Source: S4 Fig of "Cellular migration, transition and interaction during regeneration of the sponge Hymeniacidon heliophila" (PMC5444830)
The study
The authors place paired glass coverslips inside a cut in a living sponge for at least four days in the sea, then remove them with internal tissue attached. Removal is time 0 of regeneration. The tissue is kept in natural seawater at 18–20°C, without feeding, and studied by live imaging, electron microscopy and staining.

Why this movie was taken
Fields with different cell densities were filmed; this one has a high density of mesenchyme-like cells (cells of the sponge's inner region, spherical to spindle-shaped). The tissue also contains spicules, the needle-like silica skeleton pieces. The image is greyscale transmitted light; no fluorescent marker or added treatment is indicated. Single panel, inverted microscope, one image every 10 min; the printed clock (h:min) runs from 00:00 to 16:30. Scale bar 50 µm.

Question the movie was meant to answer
How do the cells and spicules in a cell-dense region behave during the first hours of regeneration?

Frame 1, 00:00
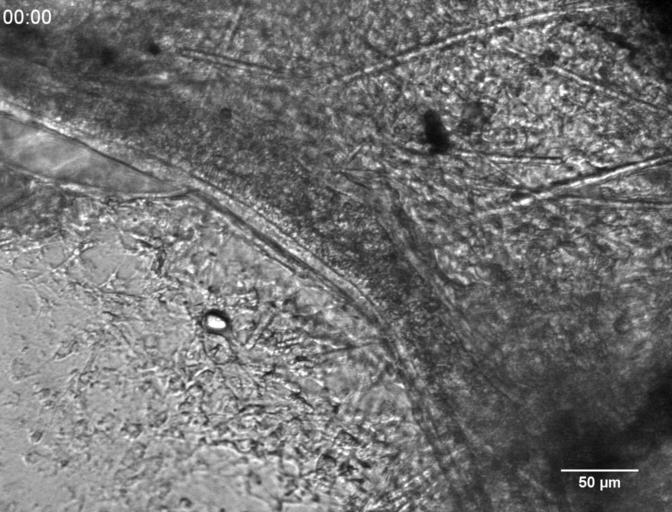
The system is the inner tissue of a sponge, newly cut off from its body and starting to reorganise on glass. In an intact demosponge, mesenchyme-like cells crawl through the mesohyl, a collagen-rich matrix between the outer epithelium and the water canals. They secrete matrix, carry material, and include stem-like archaeocytes that can replace other cell types. Silica spicules, normally bound into the skeleton by collagen or spongin, stiffen this soft tissue. Having no muscle, the sponge must remodel through cell crawling, adhesion and contractility, and this movie asks whether a crowded cell population moves cells alone or its skeleton too.

At time 0 the tissue is uneven. A thick, granular cell mass, too crowded to resolve most individuals, holds straight spicules lying at several angles. A smooth, cord-like band borders it, probably bundled matrix or a stretched tissue margin, and splits around a clear lens-shaped space that could be a canal remnant or a gap left by tearing. Beyond it the tissue thins, and spindle-shaped and branched cells contact one another by fine processes, with almost bare glass farther out. These shapes suggest cells already attached and spread during the days in the sponge, but one frame cannot show whether they are migrating.

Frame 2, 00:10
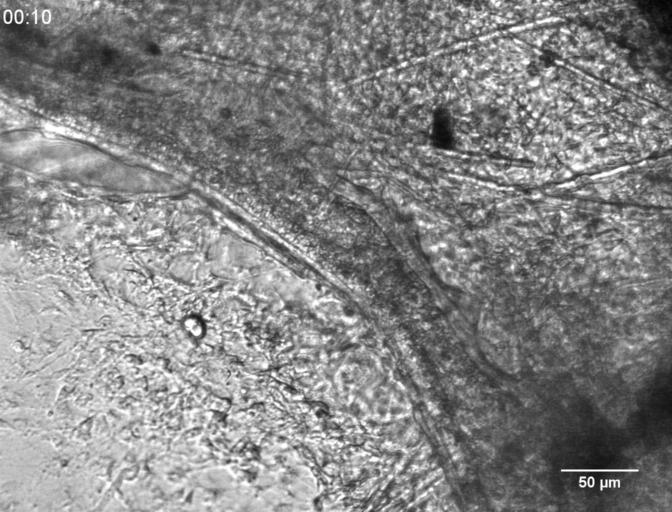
The dense tissue is already rearranging its skeleton along with its cells. Beside the dark body, one spicule has slid lengthwise, its free end shifting roughly 15 µm toward the cord, and tilted by several degrees. Neighbouring spicules changed much less or differently, and dark inclusions elsewhere in the mass barely moved, so this is local movement rather than drift of the whole field. Silica cannot move itself; crawling cells or local matrix contraction probably pull on it, though the frames do not show which cells. A newly sharp spicule nearby may only have tilted into focus.

Outside the cord, the thin cell population has spread farther onto the bare glass: about 40% of the outermost area was bare at 00:00 and about 30% is now. Such quick spreading fits active crawling, left open at time 0. A refractile round body moved about 14 µm the same way, but it may be inert cargo, so its pace is not a cell speed.

Inside the mass, a sharp, scalloped edge now shows along the granular strand beside the cord, with paler tissue behind it. The lens-shaped space has narrowed slightly, perhaps because the surrounding tissue relaxed or was pulled.

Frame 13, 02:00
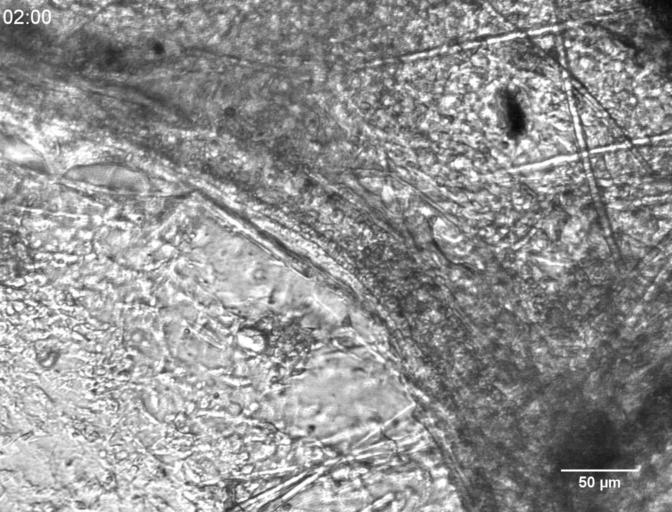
The cells keep turning over the skeleton, one spicule at a time. From about 00:50, a spicule in the dense mass swings through roughly 60° in just over an hour, while the one it crosses tilts only slightly. One turning inside shared tissue points to unequal pulls along its length, probably from attached crawling cells, rather than bulk flow. The nearby dark body tumbles and ends nearly 50 µm away, about half of that in the last 20 minutes. In freshwater sponges, specialised transport cells carry spicules (PMC6322483); these frames do not identify the movers.

Outside the cord, cells cover nearly all the formerly bare outer glass by about 00:50, but later leave a clear strip beside the cord, suggesting redistribution outward. A fan of spicules there now lies more exposed and reaches farther from the cord. The refractile body goes back toward the cord, so it is not simply carried with the spreading cells.

Two clear spaces open or shrink. Beside the granular strand, an oval gap with a sharp edge widens until about 00:50, then tissue fills it by about 01:20–01:30. The lens-shaped space persists until about 01:40, then tissue divides and largely closes it, perhaps by contraction or cell infilling.

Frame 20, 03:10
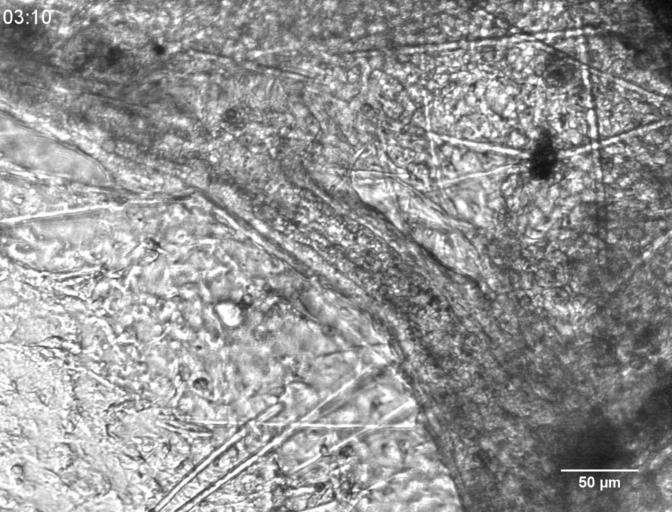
Cells and skeleton keep rearranging, but several of the movements reverse, as expected if opposing pulls compete. The steep spicule in the dense mass swings about 25° by 02:40, then returns more than halfway, while the one it crosses turns far less. This supports local, changing traction, probably from attached cells, over steady flow. The dark body barely moves until 02:20, then travels to the crossed spicule; whether it attaches is unclear.

Outside the cord, cells repopulate the clear strip, mostly after 02:20, so the earlier outward redistribution was not lasting. The spicule fan there splays, one member ending nearly parallel to the lower edge of the field and others steeper.

Both clear spaces reopen. The lens-shaped one returns as a broad space along the cord, perhaps as fluid refills it. Beside the granular strand, the sharp margin and a narrow gap form again from about 02:40, in the same place as the gap that opened and closed during the first 90 minutes. A space that returns to one site suggests a lasting fluid compartment being emptied and refilled more than a fresh tear, though tissue condensing under tension is also possible.

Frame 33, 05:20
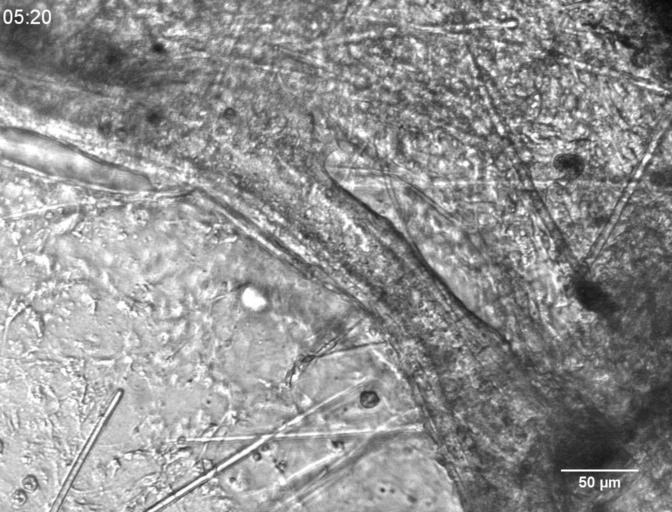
The cells keep moving the skeleton while the strand beside the cord is reshaped. The strand's sharp inner margin extends from about 100 to 170 µm, with an elongated clear gap alongside it, and the strand looks more fibrous and aligned, which suggests tension. The gap occupies the site where one opened in the first hour, so a refilled fluid space remains likelier than a tear. The first clear space persists, but becomes narrower, longer and smooth-walled; canal identity remains unproven.

Most spicule turning comes after 04:40. A long spicule lying deeper in the dense mass swings by about 50° in 40 minutes, while the steep one leans about 20° the opposite way, making a V. The shallow spicule that the steep one crossed stays nearly flat. Such different turning again favours local traction over bulk flow. The dark body leaves the crossed spicules and travels nearly 100 µm, fastest around 03:50–04:20, ending at the point of the V, where both spicules' ends converge. Cells gathering there may draw the ends together, but contact is not resolved.

Outside the cord, cells thin out by 04:20, so the repopulation was also temporary; they may have crawled away or moved beneath the mass. One fan spicule slides about 100 µm from the cord, mostly by 04:20, and steepens, probably pulled by cells before they dispersed.

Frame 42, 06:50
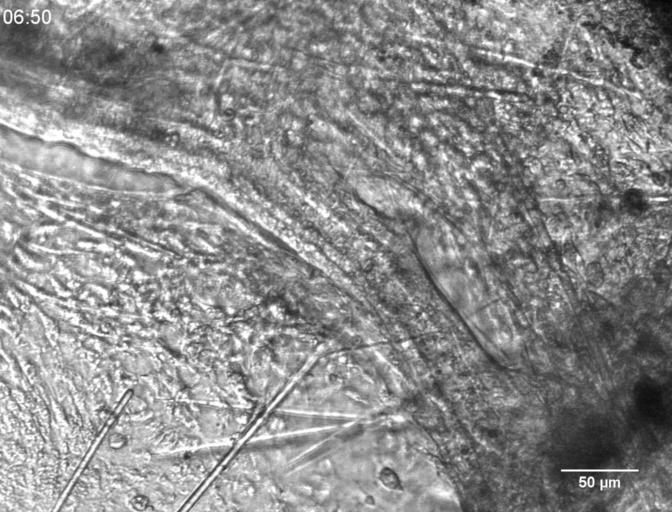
The cells outside the cord now pour back as a crowded, aligned population, so the thinning by 05:20 was another temporary phase. They return gradually until 06:20, then within half an hour elongated cells form dense, curving streams over the formerly sparse glass. That is too fast for division, so migration probably dominates, including cells emerging from other depths. Shared alignment suggests that neighbours or matrix fibres guide them, though single tracks cannot be followed.

Spicules keep being pulled individually. The isolated spicule outside the cord swings upright by about 20° by 06:00, then returns as cells arrive; a thick fan spicule steepens by nearly 20°. In the dense mass, the V's far arm steepens and leaves view, while one dark body reaches a near-horizontal spicule and moves along it, possibly carried by cells.

The gap inside the strand loses its upper part, mostly after 06:20, as tissue bridges it. The earlier separation is therefore partly reversible. The first clear space pinches near 06:00 but reopens, with a scalloped wall.

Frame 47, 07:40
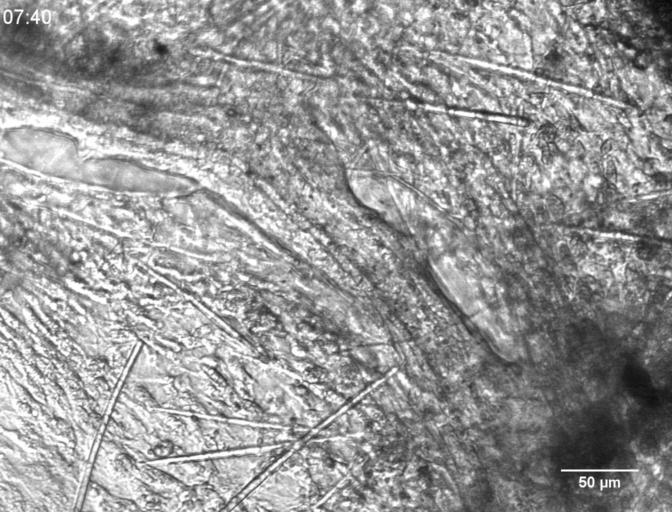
The cell influx outside the cord continues: elongated cells still lie in aligned streams, and by about 07:20–07:30 they also cover the last clear patch beside the dense mass. This again fits migration better than division.

As cells fill in, the spicules outside the cord move separately. The isolated spicule slides about 30 µm toward the cord and steepens by roughly 10°. The thick fan spicule's inner end travels about 50 µm toward the dense mass and the spicule becomes about 10° shallower, reversing part of its earlier steepening, while thinner neighbours shift slightly away. Long parallel spicules within the mass move less, by about 5–20 µm. Differing local traction by attached cells probably explains this, though single contacts are unresolved.

The dark body stays beside a tilting spicule and shifts about 20–30 µm by 07:30; if this is the same spicule, they may move together.

The strand's gap reopens above its tissue bridge around 07:00–07:30, then narrows again in the middle. From 07:30 a tissue bulge pinches the first clear space into two lobes, perhaps by local contraction or cell intrusion.

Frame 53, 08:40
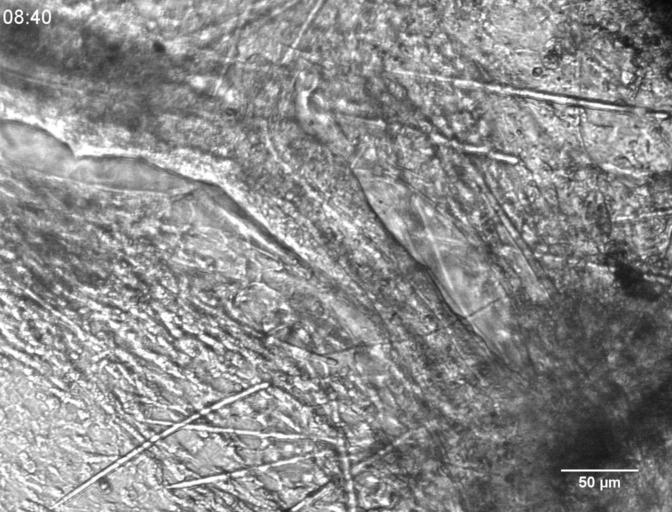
The cells outside the cord crowd toward the cord, but this time they do not abandon the outer glass. Around 08:20–08:40 the cells farthest out become thin and sparse while aligned cells stay dense nearer the cord, and almost no glass is left bare, unlike the thinning around 05:20. The influx therefore largely holds. The isolated spicule has already swung about 40°, mostly from 08:00 to 08:30, its inner end travelling some 85 µm toward the dense mass. Attached cells probably drag it, since thinner fan spicules turn far less.

Within the mass, the parallel spicules shift more than before: one moves sideways by about 25 µm. A dark body climbs roughly 60 µm between 08:00 and 08:20 to a near-horizontal spicule and remains there, though attachment is unproven.

The strand's gap lengthens away from the dark mass until about 08:20, then tissue pinches off its tip while the main part becomes continuous and wider. Parallel fibrous streaks beside it suggest tension. The first clear space loses its bulge, then regains it by 08:30, consistent with reversible contraction of its wall.

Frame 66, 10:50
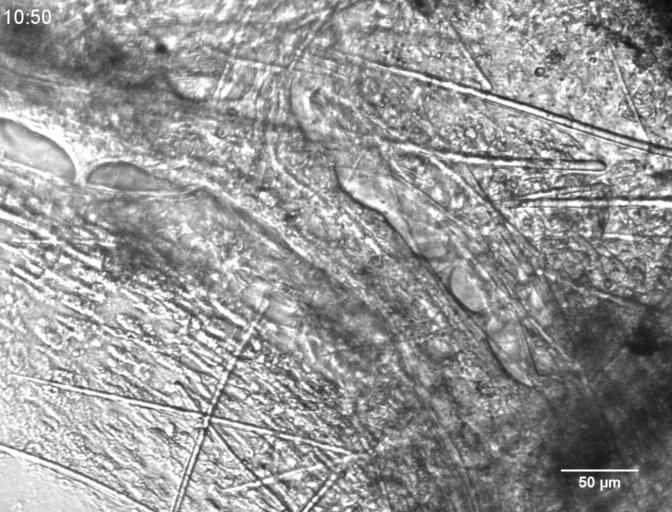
The cells outside the cord thicken again over the outer glass by about 09:20, then start to draw inward together. After 10:10 a long, gently curved spicule comes into view along the outer edge of the cells and moves inward by about 35 µm, and from about 10:30 bare glass lies beyond it. The aligned cells and the spicule at their edge withdraw together, so the cells may now act as a connected sheet.

The isolated spicule first tips nearly flat by 09:00, then swings upright by about 55°, half of that after 10:10, ending across the cell streams. Cells probably pull its ends unequally. In the dense mass, one spicule slides steadily, its free end advancing nearly 60 µm away from the cord. The dark body drops toward the dark mass, mostly between 09:40 and 10:10, so its earlier stop at a spicule was again temporary.

The strand's gap is still open along its main part at 10:00; at 10:10 a fold of tissue splits it, and by 10:50 it is a row of rounded chambers. The first clear space pinches into two after 10:30. Such rounded walls again favour fluid-filled spaces lined by flat cells, perhaps canal-like, over tears, though no lining cells are resolved.

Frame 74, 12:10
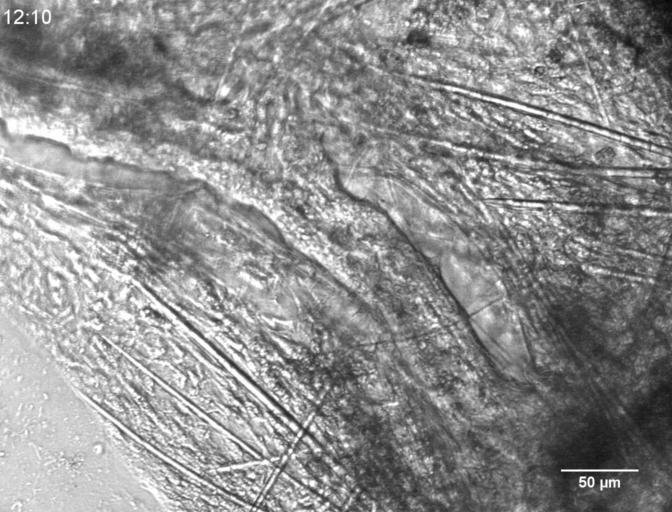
The cells outside the cord pull back as a connected, aligned population and now bring much of their skeleton with them. The tissue margin retreats roughly 45 µm, baring a wide strip of glass. The curved spicule at the edge turns and moves inward with it. The long spicule crossing the streams swings about 25°, until it nearly parallels cells and margin, and another long spicule or bundle lines up the same way. Shared tension probably aligns them, although the upright spicule stays crosswise and slides off toward the lower edge after 11:40, so pulls remain uneven.

In the dense mass, the sliding spicule keeps advancing, its free end leaving view by about 11:20.

The strand's chambers merge into one gap around 11:20–11:30, while the first space loses its constriction and becomes a narrow channel. Such reversible partitions fit fluid-filled spaces with contractile or mobile walls; canal identity remains unproven.

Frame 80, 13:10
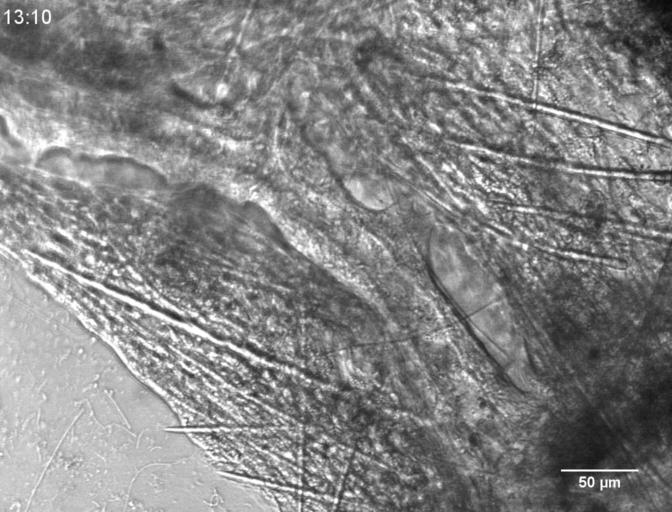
The cells outside the cord keep pulling inward as a connected sheet. Their margin withdraws about 25–35 µm over the hour without a pause, at roughly 0.4–0.6 µm/min, most in its middle and lower parts, and becomes sharp and smooth, as expected under tension. Fine filaments remain on the bared glass, perhaps retraction fibres or matrix.

As the cells compact, the long spicule flattens by about 20°, mostly between 12:30 and 13:00. It no longer parallels the margin but still follows the nearby cell streams, so local cell pull explains its angle better than the margin-wide tension I suggested. The upright spicule reverses its slide, pushing back into the tissue and turning nearly vertical. A crosswise spicule is left with its tip projecting beyond the retreating cells. The long spicules in the dense mass move much less.

The strand's gap divides around 12:50 as tissue closes its middle, leaving a shrinking upper lobe and a rounded lower chamber. The first space becomes scalloped and pinches near one end. Repeated constriction and rounding again favour mobile or contractile walls around fluid.

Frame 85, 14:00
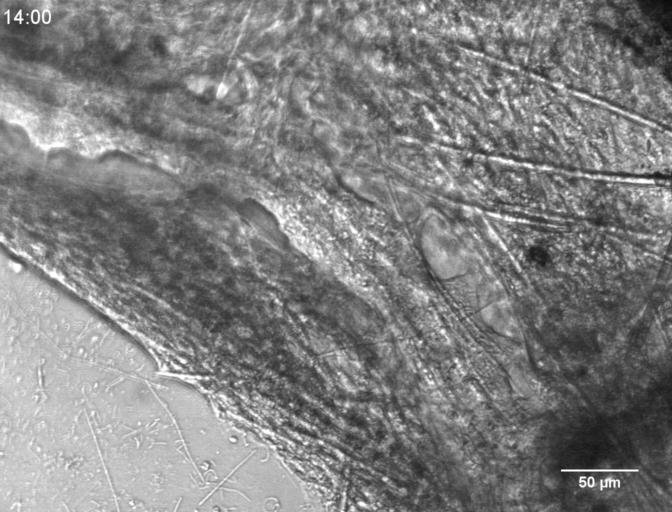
The cells outside the cord keep contracting as a cohesive sheet, which now thickens as well as retreats. Its margin withdraws roughly 20–25 µm in the lower part but little farther up, while the cells behind it darken and pack until the long spicule is lost from view by 13:40. The crosswise spicule's tip is drawn about 35 µm inward with the cells, and the margin hangs as smooth concave arcs on either side, as expected of a taut edge propped by a stiff point. Filaments on the bared glass change position repeatedly, so many are probably loose material, not the retraction fibres I suggested.

In the dense mass, a dark body crosses the long spicules and travels about 150 µm after 13:20, fastest until 13:40, while those spicules shift far less. This points to individual transport, by its own crawling or by carrier cells.

The strand's upper lobe collapses from 13:30; the lower chamber is notched at 13:50, then folded and partitioned, supporting mobile or contractile walls.

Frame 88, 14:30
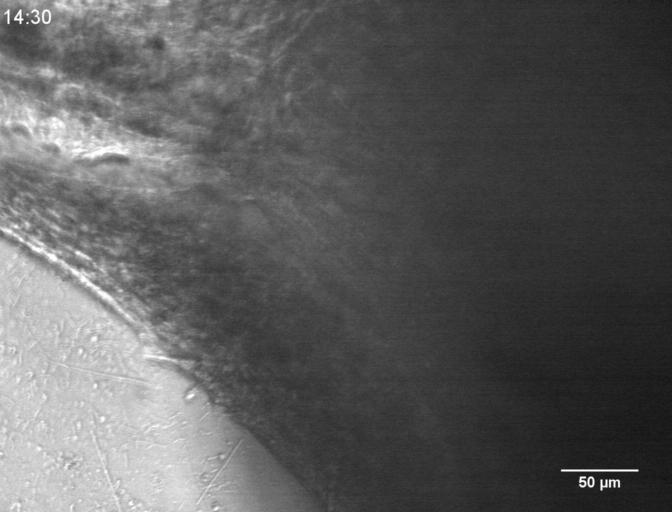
The tissue keeps remodelling until 14:20; after that, most of the field goes dark, which is probably not biological. The shade is featureless and soft-edged and also dims bare glass beyond the margin, so something out of focus, perhaps floating tissue or another object, is probably blocking the light rather than cells suddenly thickening. At 14:30 only the outer sheet and nearby cord can be read.

Before that, the strand's fluid spaces redistribute. The upper lobe reopens into an elongated space, so its collapse was temporary. The middle chamber rounds up as its folded wall smooths, while the clear area below it fills with tissue and a small rounded pocket persists farther along. This fits mobile walls shifting or resealing fluid compartments.

A dark body travels about 80 µm toward the dark mass by 14:20, while the long spicules barely move, again favouring individual transport. The sheet's retreat slows to roughly 5–10 µm, and the crosswise spicule's tip slides about 15 µm along the margin, so it remains under uneven pull.

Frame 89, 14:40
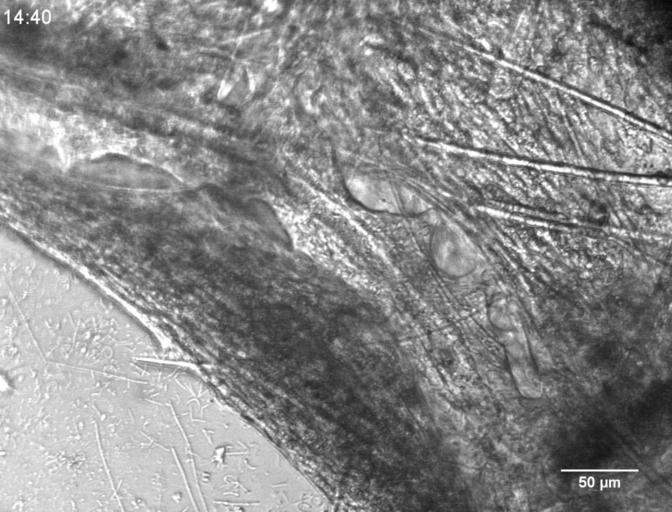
The tissue comes through the dark interval intact, with the same architecture. The cord, the dense mass with its long spicules, and the strand's chambers are all readable again, which confirms that the shade was something passing through the light path and not cells thickening. Loose rods on the bare glass lie differently, but they shift at almost every step, so they say nothing about what cast the shade.

The strand's fluid spaces still lie in a row: an elongated upper space, a rounded middle chamber and, farther along, a small pocket beside a longer clear lobe. That lobe suggests fluid has reopened part of the area that had filled with tissue. Smooth, rounded walls still favour fluid-filled compartments over tears, though no lining cells are resolved.

Outside the cord, the sheet's margin moves only about 5 µm, in places slightly outward, so its retreat has nearly stalled. The crosswise spicule protrudes roughly 8 µm farther, with tissue still curving taut to either side. In the dense mass, aligned cells or fibres run obliquely across the long spicules, so alignment there is not simply set by the skeleton.

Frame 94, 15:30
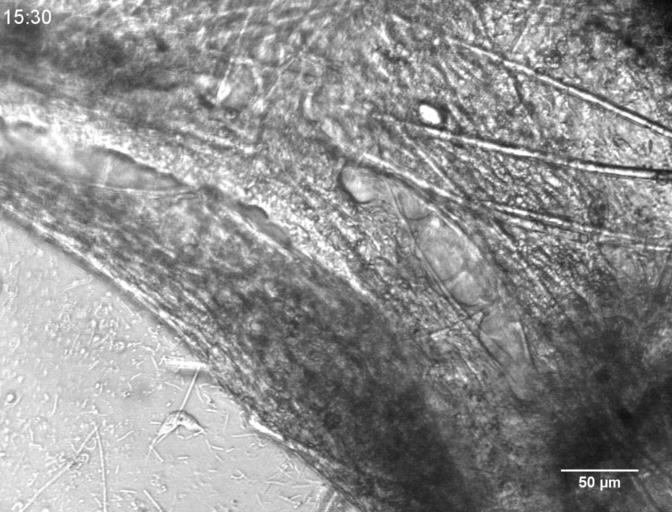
The sheet outside the cord resumes its retreat, so the stall at 14:40 was only a pause. Its margin withdraws roughly 10 µm, gradually. The tissue tented beside the crosswise spicule lets go by 14:50, leaving more of the needle exposed; its tip is then drawn about 35 µm inward by 15:20, probably by cells gripping its buried end. Another spicule emerges along the margin, parallel to the aligned cells.

In the dense mass, a refractile body travels about 125 µm, at roughly 2–3 µm/min, and reaches a long spicule that shifts far less. Such sustained, directed travel fits a crawling cell or carried cargo better than bulk flow.

The strand's chambers join into a closely packed chain: the middle one elongates and holds thin, curved partitions, while the far lobe shortens. This again suggests fluid compartments being redivided by mobile walls. The first space becomes a tapered, scalloped channel, and its farther lobe flattens, consistent with local wall contraction.

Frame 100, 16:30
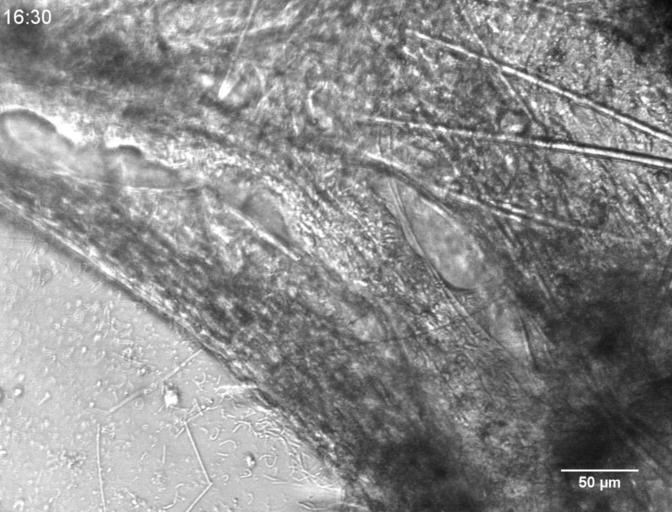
The tissue ends the movie still pulling on its skeleton and reshaping its fluid spaces, with no settled architecture. In the strand, the thin partitions vanish by 15:40 and the upper chamber closes by 15:50, leaving one smooth, elliptical compartment. The lobe beyond it lengthens until about 16:20, then becomes indistinct. The first space swells and rounds, and its flattened far lobe reopens late. Mobile or contractile walls around fluid remain the best reading; canal identity is unproven.

Outside the cord, the sheet retreats unevenly, about 10–15 µm in its lower part but little farther up, leaving curled fragments, perhaps shed matrix or debris. A marginal spicule slides steadily about 50 µm toward the lower edge, pointing to sustained local traction.

In the dense mass, the uppermost long spicule slides about 25 µm toward the cord, mostly after 15:50. What is probably the same refractile body travels about 55 µm along the spicule below, suggesting that spicules may guide transport. Across the movie, cells and skeleton thus move together, but not as one block.

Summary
Regenerating sponge tissue without muscle can remodel itself by cell crawling, adhesion and contractility, with silica spicules as passive, stiff parts. From the first 10 minutes, spicules slid and turned individually. By 02:00 one had swung about 60° while its neighbour barely tilted, and several movements later reversed.

Outside the cord, cells covered the bare outer glass within about an hour, then thinned and returned. They were sparse at 05:20, then flooded in as aligned streams from about 06:20, too fast for division, and kept the glass covered until about 10:20. From about 10:30 they drew inward as a connected sheet, baring a wide area of glass by 14:00. The margin's retreat slowed near 14:40, then resumed unevenly to 16:30.

Inside the dense mass, a gap beside a granular strand opened in the first 50 minutes, closed by about 01:30, and re-formed at the same site from about 02:40. It divided into rounded chambers by 10:50, merged and divided again, and ended mainly as one elliptical compartment. Returning to one site with reversible shape changes favours fluid spaces with mobile or contractile walls over simple tears. The brief darkening near 14:30 was probably an object blocking light.

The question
The movie answers partly. It clearly shows that a cell-dense region keeps its skeleton moving: cells migrate, align and compact, while spicules slide, rotate and change partners over minutes to hours. The arrangements at 00:00, 05:20 and 10:50 differ greatly, and neighbouring spicules moved differently, which argues against drift or bulk flow alone. From 10:30 to 14:00, the outer cells also compact together and carry spicules with them.

The movie does not show which cells grip the spicules or whether matrix contraction contributes. It cannot show that density causes the behaviour: in the same paper's low-density movie, a spicule also tilts by about 20° within an hour, so crowding is not needed to move one. Nor does it show a finished, regenerated structure by 16:30.

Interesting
1. Fluid spaces divide and merge (00:50, 10:50, 14:00, 16:30). They may be canal remnants or new canals; in a freshwater sponge, the cells lining canals contract with actin and myosin (PMC9287330). I am confident of the shape changes, but unsure of their identity. Membrane dyes, tracer beads and electron microscopy could reveal lining cells and flow; actomyosin inhibitors could test contraction.

2. Loose, fluctuating cells become an aligned sheet with a taut margin (05:20, 10:50, 14:00). Growing adhesion between cells, or to shared matrix, may let individual pulls add up. I am fairly confident of the collective retreat, but unsure of its cause. Laser cuts at the margin would test tension; tracking labelled cells and disrupting adhesion or collagen would test the mechanism.

3. A refractile body moved about 55 µm along a long spicule late in the movie. Spicules may guide transport as well as being transported. My confidence is low, because its identity between frames is only probable. Cell labelling, faster three-dimensional imaging and added glass fibres would test guidance.

